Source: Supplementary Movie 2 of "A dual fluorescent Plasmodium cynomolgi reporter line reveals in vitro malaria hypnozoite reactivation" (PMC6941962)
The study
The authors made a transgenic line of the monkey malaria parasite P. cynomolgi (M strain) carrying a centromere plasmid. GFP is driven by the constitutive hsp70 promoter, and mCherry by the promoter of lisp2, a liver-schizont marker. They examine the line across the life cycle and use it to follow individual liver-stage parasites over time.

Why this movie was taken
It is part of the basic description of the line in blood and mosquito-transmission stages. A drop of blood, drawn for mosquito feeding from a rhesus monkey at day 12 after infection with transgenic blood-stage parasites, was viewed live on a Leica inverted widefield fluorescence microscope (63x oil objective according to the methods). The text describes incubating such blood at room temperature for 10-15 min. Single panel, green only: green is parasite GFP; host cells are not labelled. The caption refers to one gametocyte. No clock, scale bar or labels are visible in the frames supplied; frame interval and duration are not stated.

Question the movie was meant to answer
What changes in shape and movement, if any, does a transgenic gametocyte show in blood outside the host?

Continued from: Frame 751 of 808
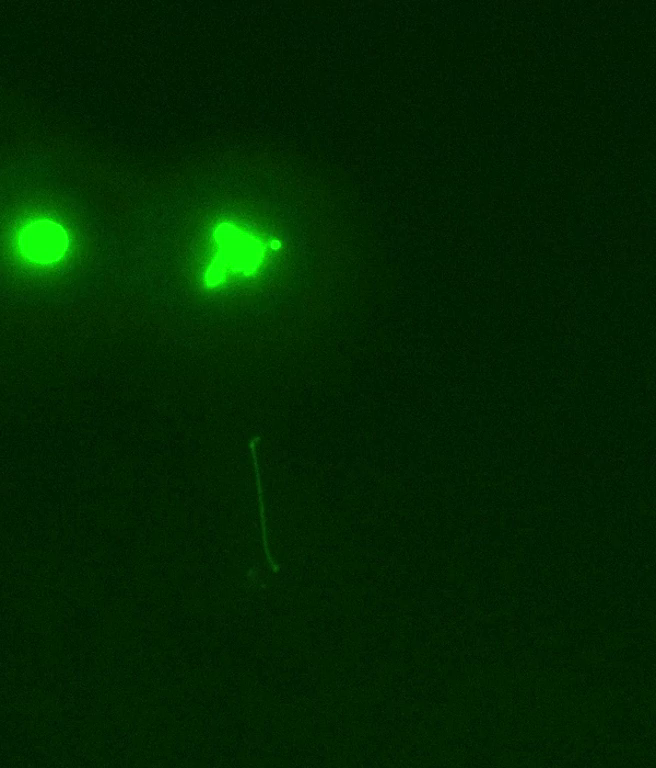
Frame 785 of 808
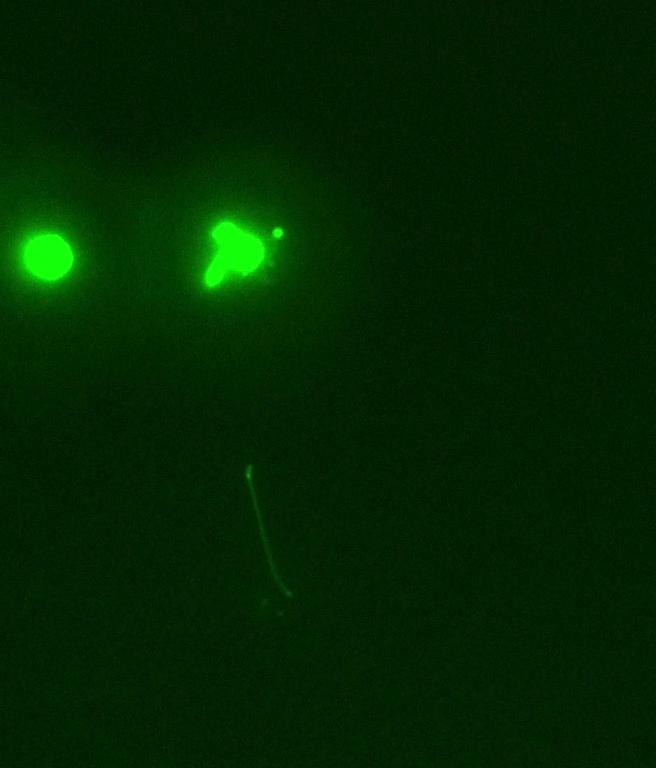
The gametocyte is still working fine processes at its surface without releasing a second gamete. It first draws the cytoplasmic bead into contact with its pointed flank; the bead then shifts quickly toward the upper lobe and moves out across a dark gap, leaving the flank rounded. This runs against the neighbouring parasite's drift, again favouring a partly emerged gamete that carries the bead, with tether recoil as an alternative. Faint threads and knobs flicker along the flank near the vacated exit site, either part-emerged axonemes or restless membrane.

The freed gamete and the neighbour both nearly pause for one image, then advance, the gamete about twice as far overall, but their later steps do not match: the gamete slows as the neighbour speeds up. Flow alone therefore does not set the gamete's pace in any simple way, although uneven flow remains possible. Dynein is probably still active: the near-end hook flips to the other side and then straightens, while that end swings out and partly back as the far end keeps moving steadily. Still, no clear wave travels along the shaft.

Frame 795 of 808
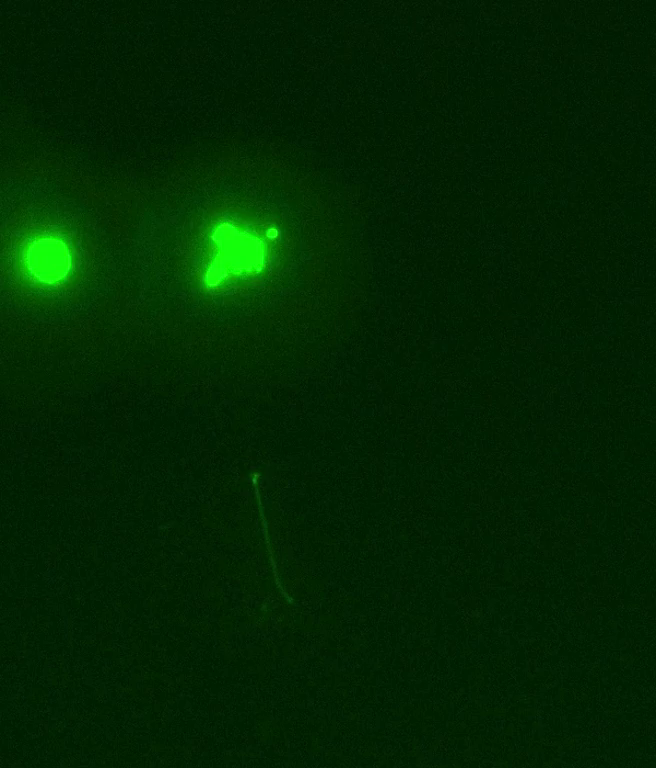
The gametocyte is again reshaping its surface without releasing a second gamete. The rounded flank near the vacated exit site becomes angular and scalloped with small knobs, where faint threads had been, while the cytoplasmic bead moves in toward the flank, leaving a narrow gap. Part-emerged axonemes being drawn back or pushing on the membrane would fit; so would membrane contracting by itself.

The freed gamete moves farther outward, roughly twice as far as the neighbouring parasite. Its near end swings sideways more than its far end, turning the shaft, and its straight tip becomes a small fork or fold, probably from residual dynein bending, though flow could help turn it.

All these changes come in one step, because each recorded image is held for about eight frames, so motion can be compared only from image to image. Compared that way since release, the gamete's steps average about twice the neighbour's, but their sizes are not clearly linked, so flow and swimming remain unseparated.

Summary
In malaria parasites generally, cooling and a pH rise in drawn blood activate gametocytes; the male assembles axonemes in its cytoplasm and releases flagellated gametes. Here hsp70-driven GFP reports only where cytoplasm lies, so male sex is inferred from behaviour. No clock is shown, so times are frame numbers; each recorded image is held for about eight frames.

At frame 1 the gametocyte already carries a long, faint filament and a short process with a swollen tip. Between 11 and 42 one other slender gamete probably swims across the field. Through about 111 the anchored filament swings widely and its shaft is smeared, probably by dynein-driven beating faster than one exposure. By about 219 the shaft is half as wide and sharp: its fast beat has largely stopped, and only the far end still curls and hooks. The short process has shrunk to a cytoplasmic bead, beside which a faint second process extends around 311–351 and shortens. The bead moves out by 401, and a curved strand links it to the body in images from about 443 to 527. A spike forms by the upper lobe from about 427 and is lost by 601. Between 611 and 619 the filament's drawn-out neck gives way to a gap; its widening by 661 makes release likely. The freed gamete then moves away, its ends bending around a stiff shaft, until at least 795. The body keeps reshaping, but no second release is seen.

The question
The movie answers the question partly. It shows clear changes of shape and movement: a fast-beating attached filament (1–111) that becomes a stiff rod with a mobile tip (from about 219), a bead, side process and spike shifting at the surface (311–601), separation of the filament (611–661) and a changing body outline (angular at 795, rounder at 693). Together these make male exflagellation the best explanation, as the authors' own title for the movie says, so the transgenic gametocyte probably keeps this ability.

It does not show activation, rounding up or red-cell escape, because the process had begun and host cells are unlabelled. DNA and axonemes are also unlabelled, and held images and unknown timing prevent beat or speed measurements. One cell without a wild-type control cannot show normal efficiency or fertility.

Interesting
First, the gamete loses its fast shaft beat while still attached (about 111–219) and remains nearly straight after release, bending mainly at its ends (661–795). The straightness without a neck to hold it suggests a stiff axoneme rather than tension. I am fairly sure of the shape, but unsure of the cause: energy may be running out (male gametes of other *Plasmodium* appear to depend on glycolysis, PMC4150949), the axoneme may be incomplete, the cell may be partly stuck, or the imaging light may have harmed it. The free gamete that crosses four to six body widths per image (11–42), along a bending path, is a useful contrast: this released one moves only a small fraction of its length per image. High-speed imaging with a tubulin label, at several light doses and with added glucose, could test this.

Second, the cytoplasmic bead moves repeatedly without leaving, at times against the neighbour's drift (601, 785). It may be cytoplasm trapped on a part-emerged second gamete, or on an elastic membrane tether; I favour the gamete moderately. A membrane dye plus a live tubulin probe would separate them, and blocking dynein should stop active motion.

Third, release comes long after the fast beat fades, although beating is thought to complete cytokinesis and free gametes (PMC4150949, PMC5457135). Weak beating may have delayed separation, with neck thinning, flow or the still-moving tip finishing it. This is tentative, from one event. Timed imaging of many cells, with membrane and red-cell labels, could relate neck thinning, beating and flow to detachment.

